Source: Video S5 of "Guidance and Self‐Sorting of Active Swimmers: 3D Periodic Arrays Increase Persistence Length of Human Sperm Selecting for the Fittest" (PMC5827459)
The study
The authors use computer simulations to design a flow-free microfluidic channel filled with a regular array of pillars, load raw human semen at the inlet, and test how the array affects sperm movement and which sperm can be collected at the outlet.

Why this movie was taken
It is one of five experimental movies, each of a different pillar spacing; this one is the 30 × 26 µm array. It is a single bright-field panel (10× objective) of unlabelled, living human sperm. The regularly spaced round objects are PDMS pillars, 10 µm in diameter, in a channel 50 µm high. The thin black lines are sperm trajectories overlaid on the image, already drawn in the first frame. Methods state recording at 10 frames per second. The printed central clock runs from 00:00 s to 04:10 s, most likely 4.1 s; the corner counter, 00:00 to 00:40, is probably a frame count. Scale bar 50 µm.

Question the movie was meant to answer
What paths do sperm take through a pillar array of this spacing?

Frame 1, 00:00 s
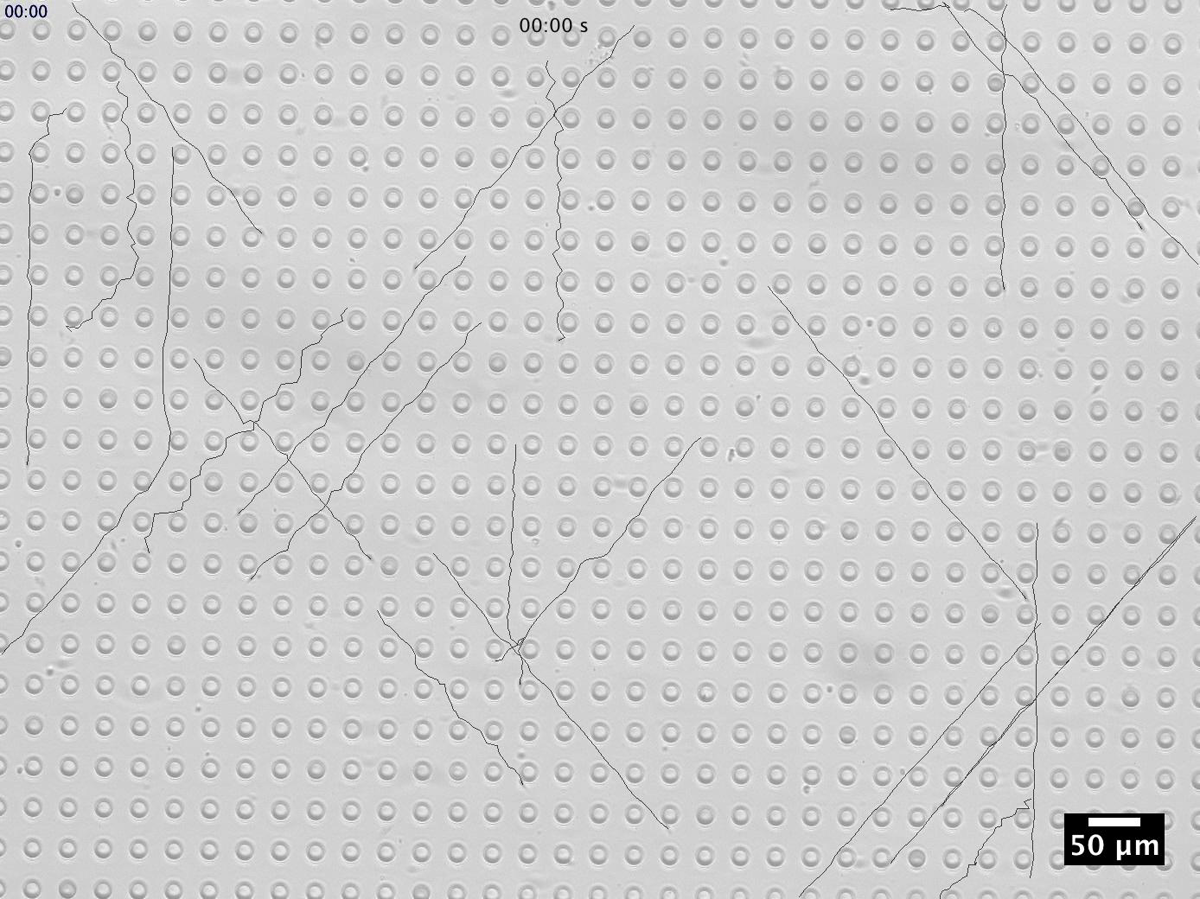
The system is living human sperm swimming through still fluid in a forest of PDMS pillars. Each cell has a head about 5 µm long, carrying the DNA, a midpiece packed with mitochondria and a flagellum of roughly 45 µm. Dynein motors slide the flagellum's microtubules to send bending waves backward and push the cell forward. With no flow, displacement should come mainly from this beating, so immotile cells and debris should travel little. In other confined settings, sperm follow walls and are redirected by contact. Here the flagellum is longer than the gaps between pillars, so cells can hardly avoid touching or hydrodynamically sensing them. The experiment asks whether this repeated steering holds sperm on particular paths.

The sperm themselves are small and faint at this instant, but the overlaid tracks preview their routes. Many sperm follow lattice diagonals or run along the lanes between columns, and one track joins a diagonal to a lane. Some paths are nearly straight, suggesting persistent progressive swimming; others zigzag, perhaps from pillar contacts or wider head swings, though 10 frames per second undersamples the beat. The longest tracks span several hundred micrometres, implying vigorous motility if covered within about 4 s. By the printed bar the pillars repeat about every 35 µm within a row and 40 µm between rows, a third more than the nominal 26 and 30 µm if those are centre-to-centre distances, so lengths and speeds read from the bar may be about a third too high. Travel direction cannot yet be read, and only the tracked cells are represented.

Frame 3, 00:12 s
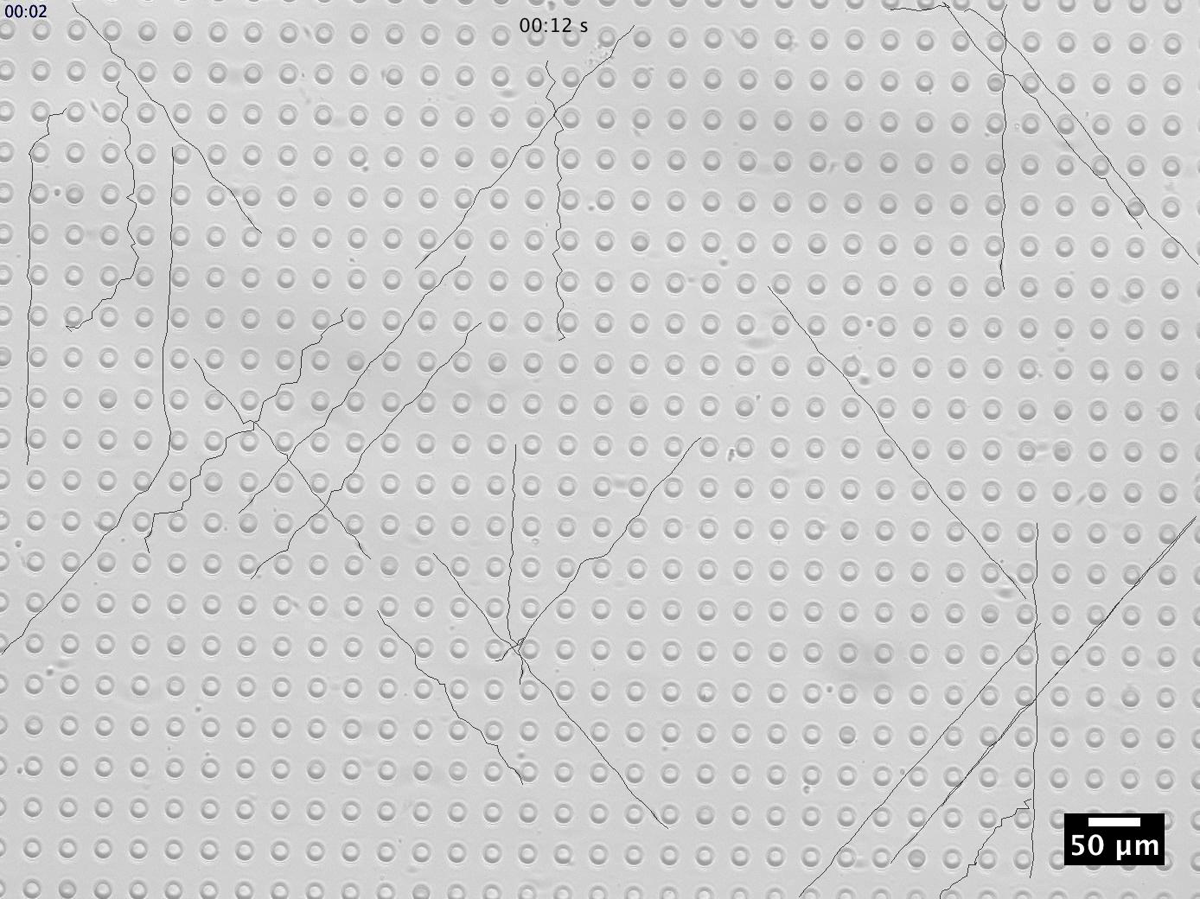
Motile sperm swim through the whole field, and they nearly all go the same way. Only about 0.2 s has passed, most likely, yet 25 cells can be followed and all 25 move toward the upper side, along diagonals of either slant or up the lanes. Their speeds range from about 55 to 155 µm/s by the printed bar. A common direction without flow probably means that these cells entered from one side, presumably the loaded inlet, and have kept going.

In the left-hand cluster of crossing paths, small dark bodies lie at the lower ends of two opposing diagonals and slide upward along them, the middle one by about 17 µm. These cells began at the lower ends, so the path joining a lane to a diagonal was probably swum from diagonal into lane.

Several isolated specks between the pillars, probably debris or immotile cells, stay put. That fits still fluid, with self-propulsion rather than drift moving the sperm. No lasting turn can be made out in so short a time, so what steers them remains untested.

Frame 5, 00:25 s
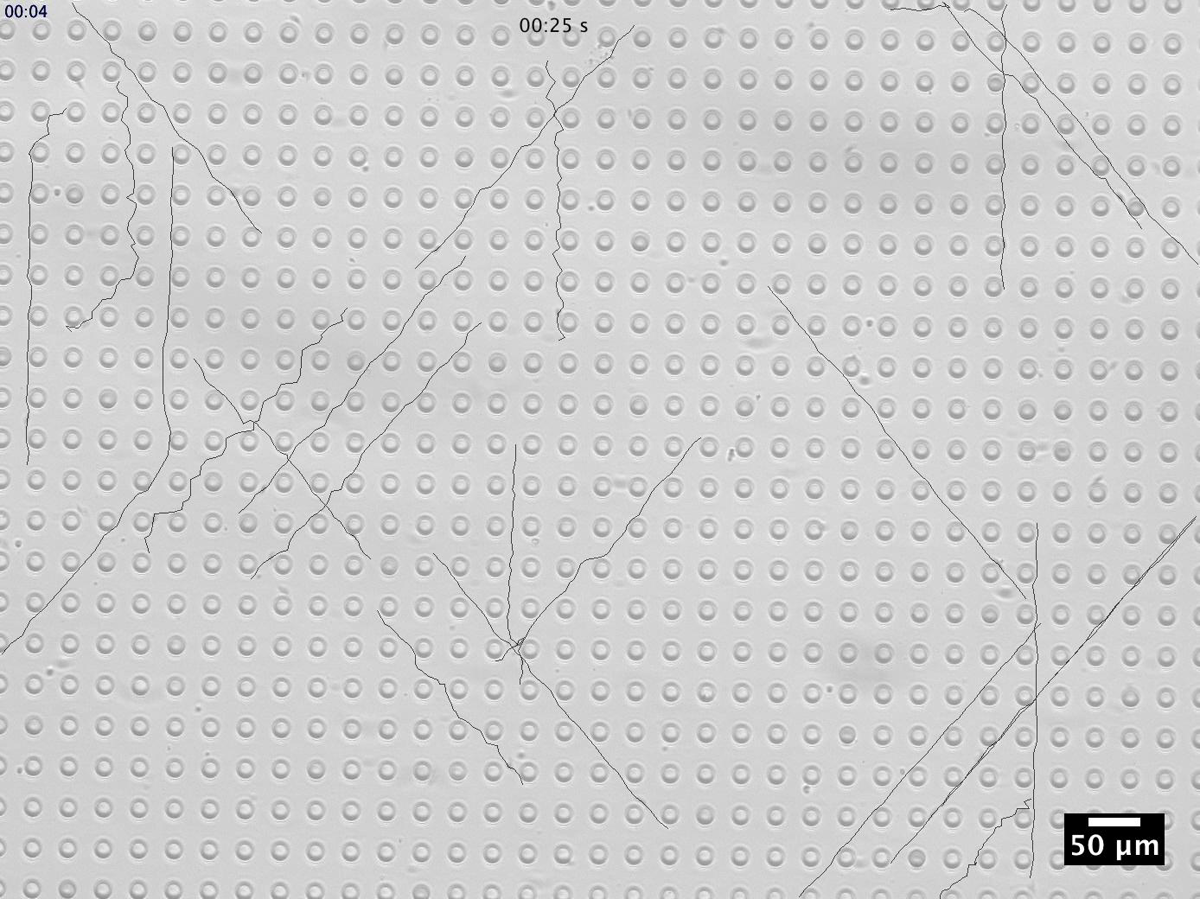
Motile sperm keep gliding between the pillars, all of those that can be followed toward the upper side. A clear example is a cell without an overlaid track, near the upper end of the long vertical track at lower right. Its small dark body advances obliquely up, passes close over the edge of one pillar and covers about 25 µm in two steps. If the interval is about 0.2 s, that is near 120 µm/s by the printed bar; if the bar overstates lengths by a third, it is about 90 µm/s, fast but reasonable for vigorous human sperm. Such steady progress probably reflects several near-symmetric flagellar beats, whose side-to-side forces largely cancel while their thrust adds up.

This cell's oblique heading matches a lattice diagonal and the neighbouring diagonal tracks, so that orientation is not confined to the tracked cells, though one short run cannot show that the pillars set it. It keeps its heading past the pillar. Nearby rounded specks stay put, again arguing against drift.

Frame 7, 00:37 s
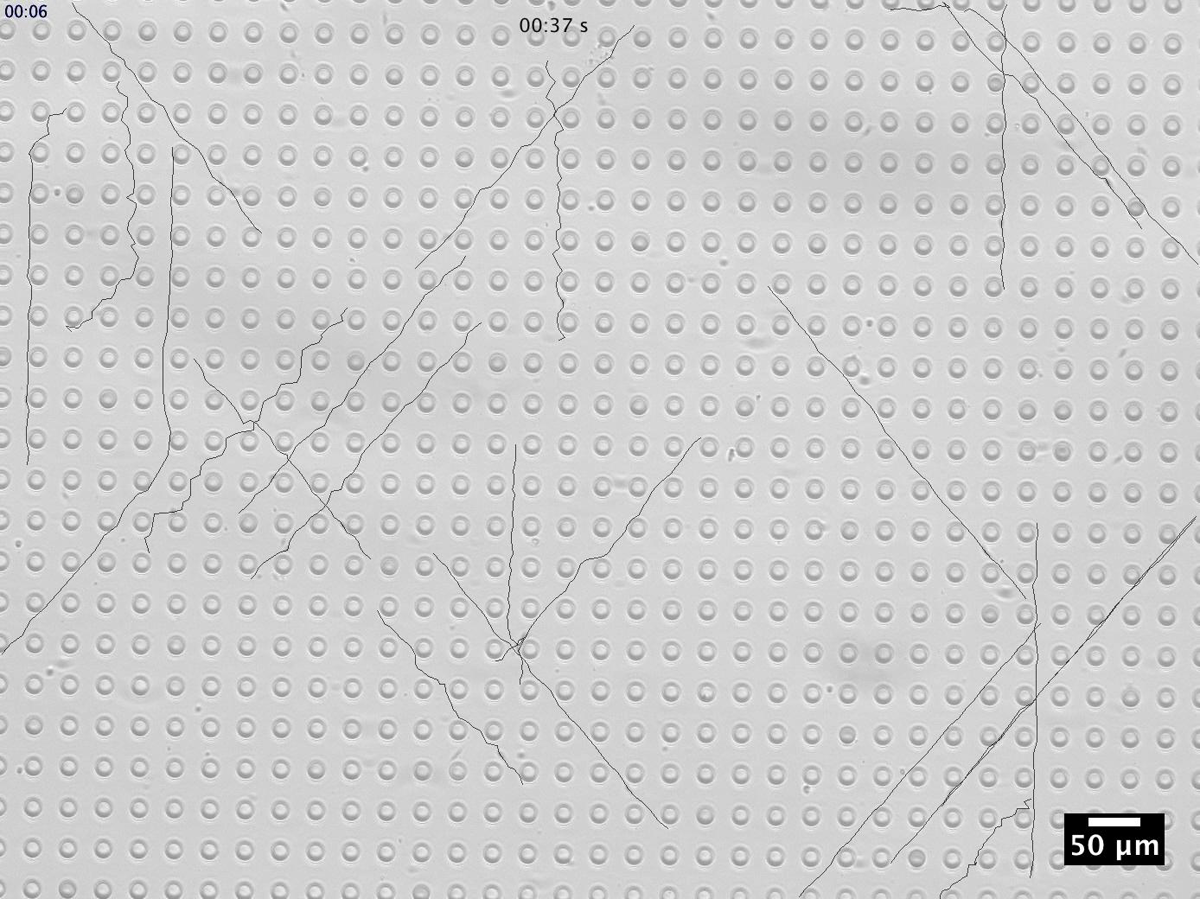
The untracked oblique sperm swims on across the lattice. It clears the pillar it has just passed, crosses the gap and reaches the lower shoulder of the diagonal neighbour, about 28 µm in about 0.2 s, still on the same slant. At some 130 µm/s it covers about half a diagonal step of the lattice per interval, so it meets a pillar every few tenths of a second and each meeting is a chance to be nudged back onto the diagonal. Elsewhere all 29 sperm that can be followed also move toward the upper side, at about 90 µm/s for the typical cell.

The rounded specks in the lower left hold their positions relative to the pillars, again consistent with still fluid. At this scale viscosity swamps inertia, so a sperm cannot coast: every micrometre of progress needs continuing dynein-driven beating, paid for with ATP. Brownian motion would shift a cell this size by well under a micrometre here, so immotile cells or debris should look stationary, as these specks do. In open chambers, human sperm near surfaces often curve; whether the pillars suppress that curvature in the straighter tracks needs longer runs or a pillar-free comparison.

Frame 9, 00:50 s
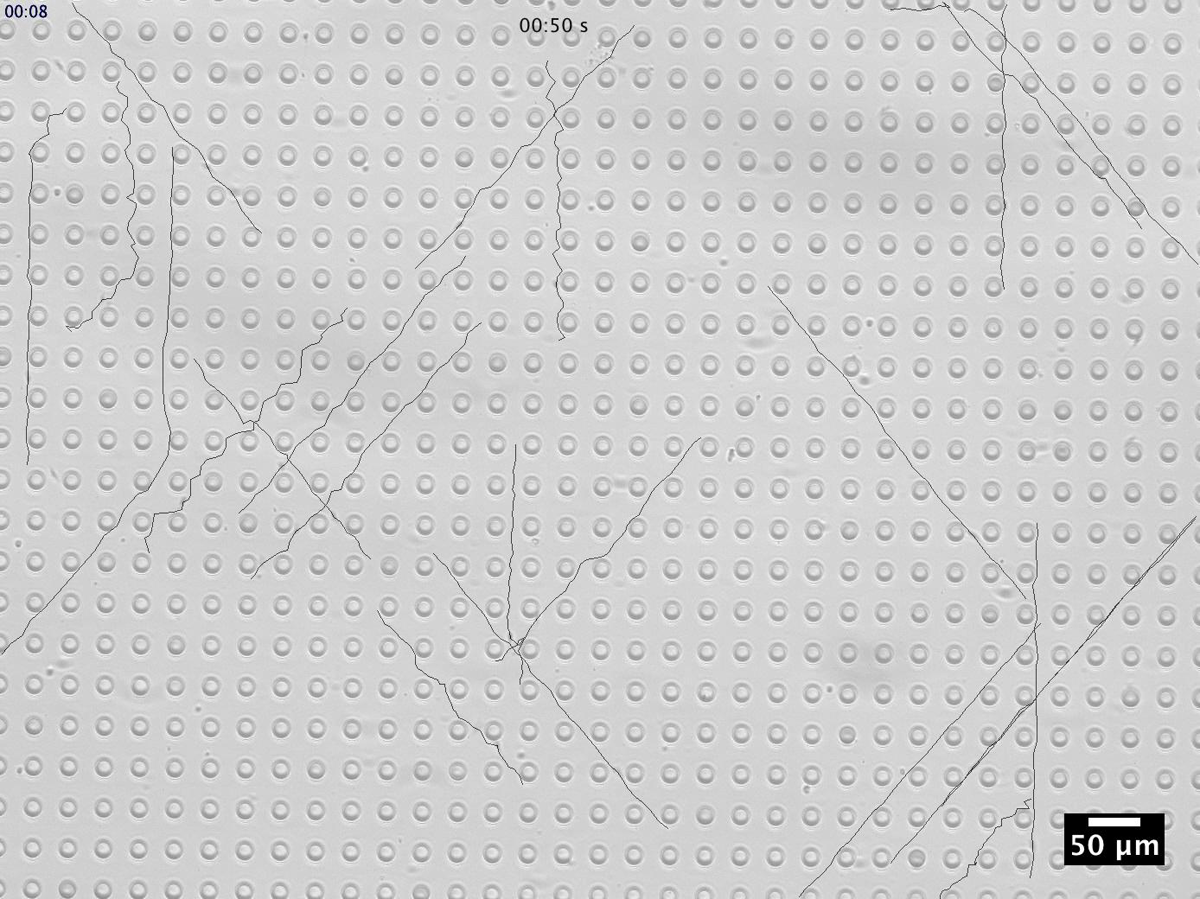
Two sperm meet pillars. An untracked sperm swims obliquely up toward one: above the long vertical track at lower right, its dark, elongated body crosses the gap between two rows and ends against or very near the next pillar's lower edge. It advances about 17 µm in roughly 0.2 s, some 85 µm/s. Two round bodies nearby do not shift, so self-propulsion rather than flow carries it.

A tracked sperm on a diagonal at upper right shows what such a meeting can do. It runs into the lower edge of a pillar, slows to about 40 µm/s, half its usual pace, and its head swings flatter, along the pillar's surface. The wall adds drag and blocks the straight route, so the beat now pushes the head along the curve. A swimmer in this position can leave tangentially where the wall curves away; in models and corner experiments with sperm, such scattering is typically some 5-10 degrees [PMC4448824].

Apparent overlap does not prove touch, because the channel is 50 µm deep and a cell may pass at another height, but slowing at the edge makes contact likely for the second cell.

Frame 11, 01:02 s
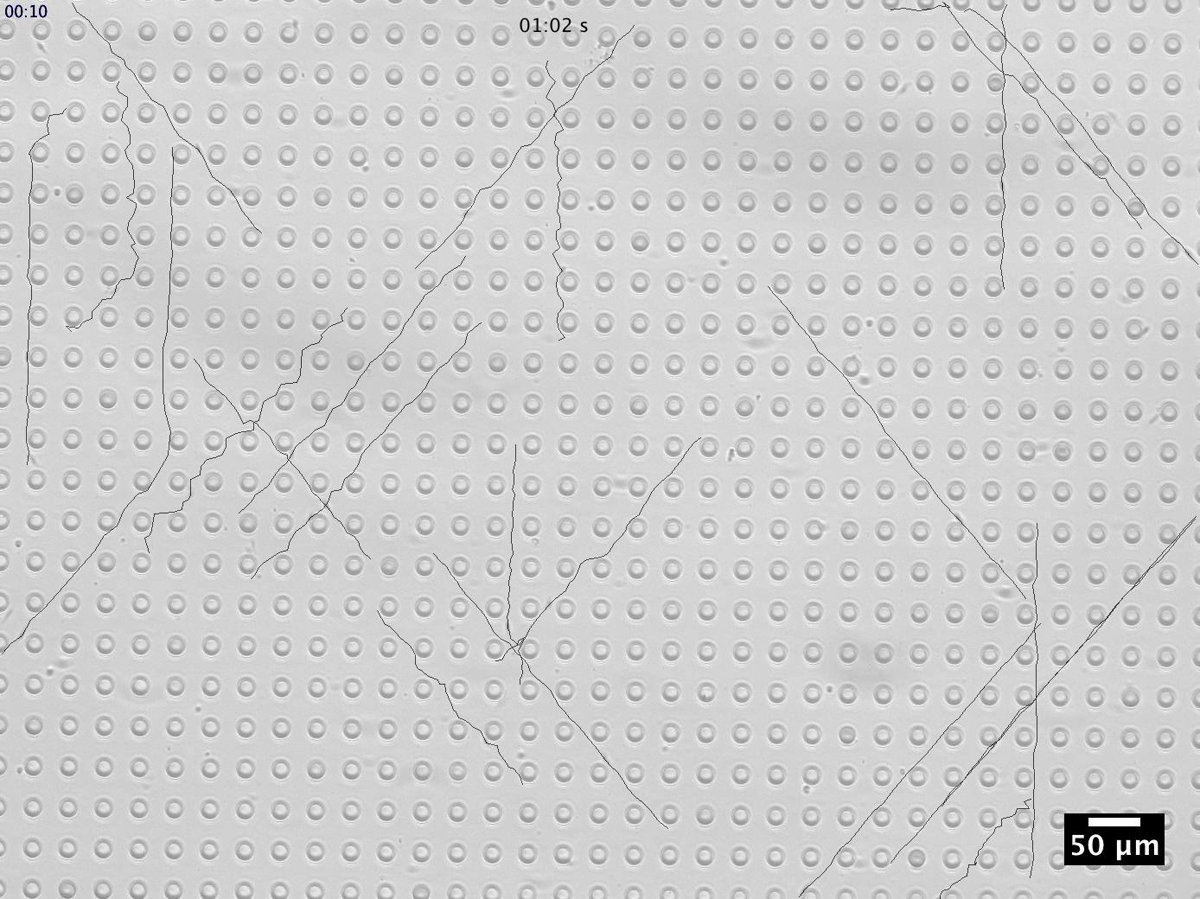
The sperm that reached the pillar slides along its surface and comes off the other side. Its dark body passes under the lower edge, lies over the right flank and then stands clear beside it, about 14 µm in 0.2 s. That is near 65 µm/s, a little slower than its approach. Its slant afterward is close to its slant before, so the pillar seems to have guided it round rather than turned it. The tracked diagonal sperm that slowed at a pillar does the same: it rounds the flank, regains about 80 µm/s and resumes its diagonal.

The faster oblique sperm followed since the start crosses the gap about two rows below, tilted along the same diagonal, by roughly 30 µm. Two cells of different speed thus follow parallel diagonals through neighbouring gaps. This is what guidance along the lattice would give, although cells that entered pointing that way would look similar. The nearby round bodies have not moved.

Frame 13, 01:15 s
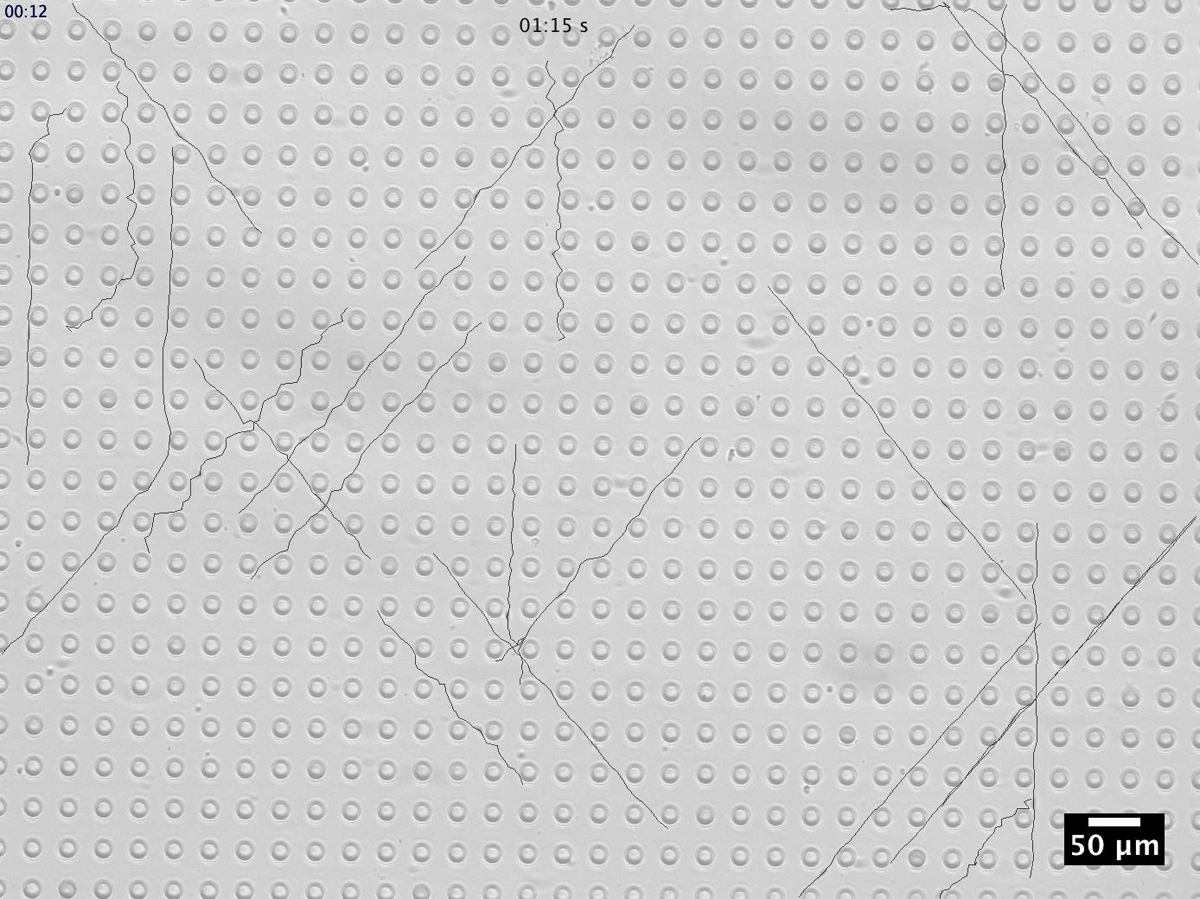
The fast oblique sperm continues through the lattice. Its dark body skims the left shoulder of a pillar and, by the end of the interval, lies just above it, having advanced about 27 µm in about 0.2 s, or near 130 µm/s. It keeps its slant, so this close pass has not turned it.

About two rows above, the sperm that has just rounded its pillar swims on into the next gap by about 15 µm, near 75 µm/s, its usual pace. Its heading is little changed, so its contact cost it little time and no lasting direction.

At far left, a tracked sperm on the zigzag path meets a pillar more squarely. Coming up a diagonal, its body lies against the pillar's lower right side and follows that flank upward. Pillar contact therefore ranges from a brief brush to sliding along the wall. The rounded bodies hold still, so flow is not carrying any of these cells.

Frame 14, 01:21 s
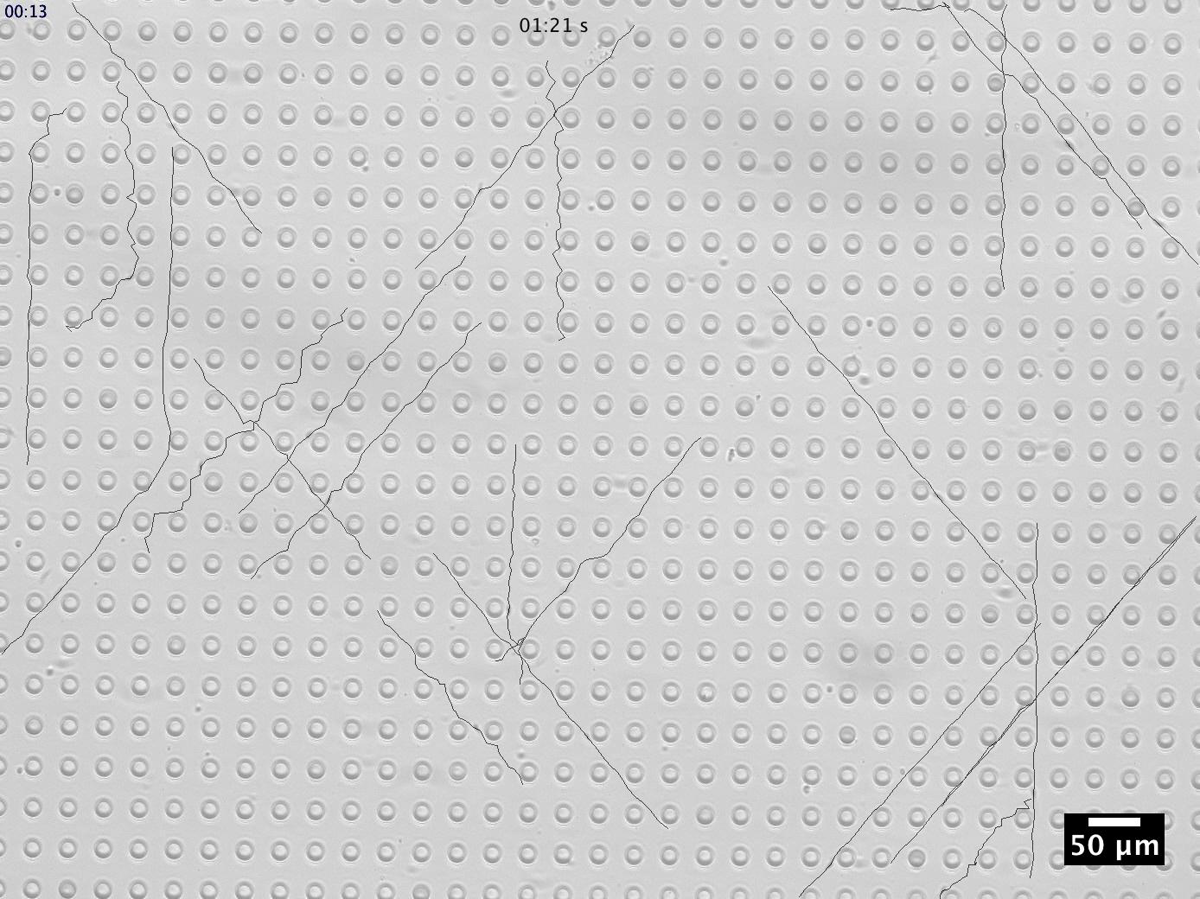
Both untracked sperm keep swimming up and across the lattice, in a step half as long as the others: one recorded frame, about 0.1 s. The fast oblique sperm leaves the space just above its pillar and moves toward the next lane by about 15 µm, in line with its earlier pace. Its body ends more upright, but this need not be a turn. Human sperm heads swing from side to side with each flagellar beat, and one frame cannot separate that swing from a lasting change of course.

The second sperm, about two rows above, slides some 8 µm further from its pillar, mostly sideways and still tilted, near 75-80 µm/s. It is back at the pace it held before contact, so the pillar left no lasting mark on its beat. Rounded bodies close by stay put, so flow did not carry it.

On the zigzag path at far left, the tracked sperm leaves one pillar's flank and crosses toward its neighbour in the same row.

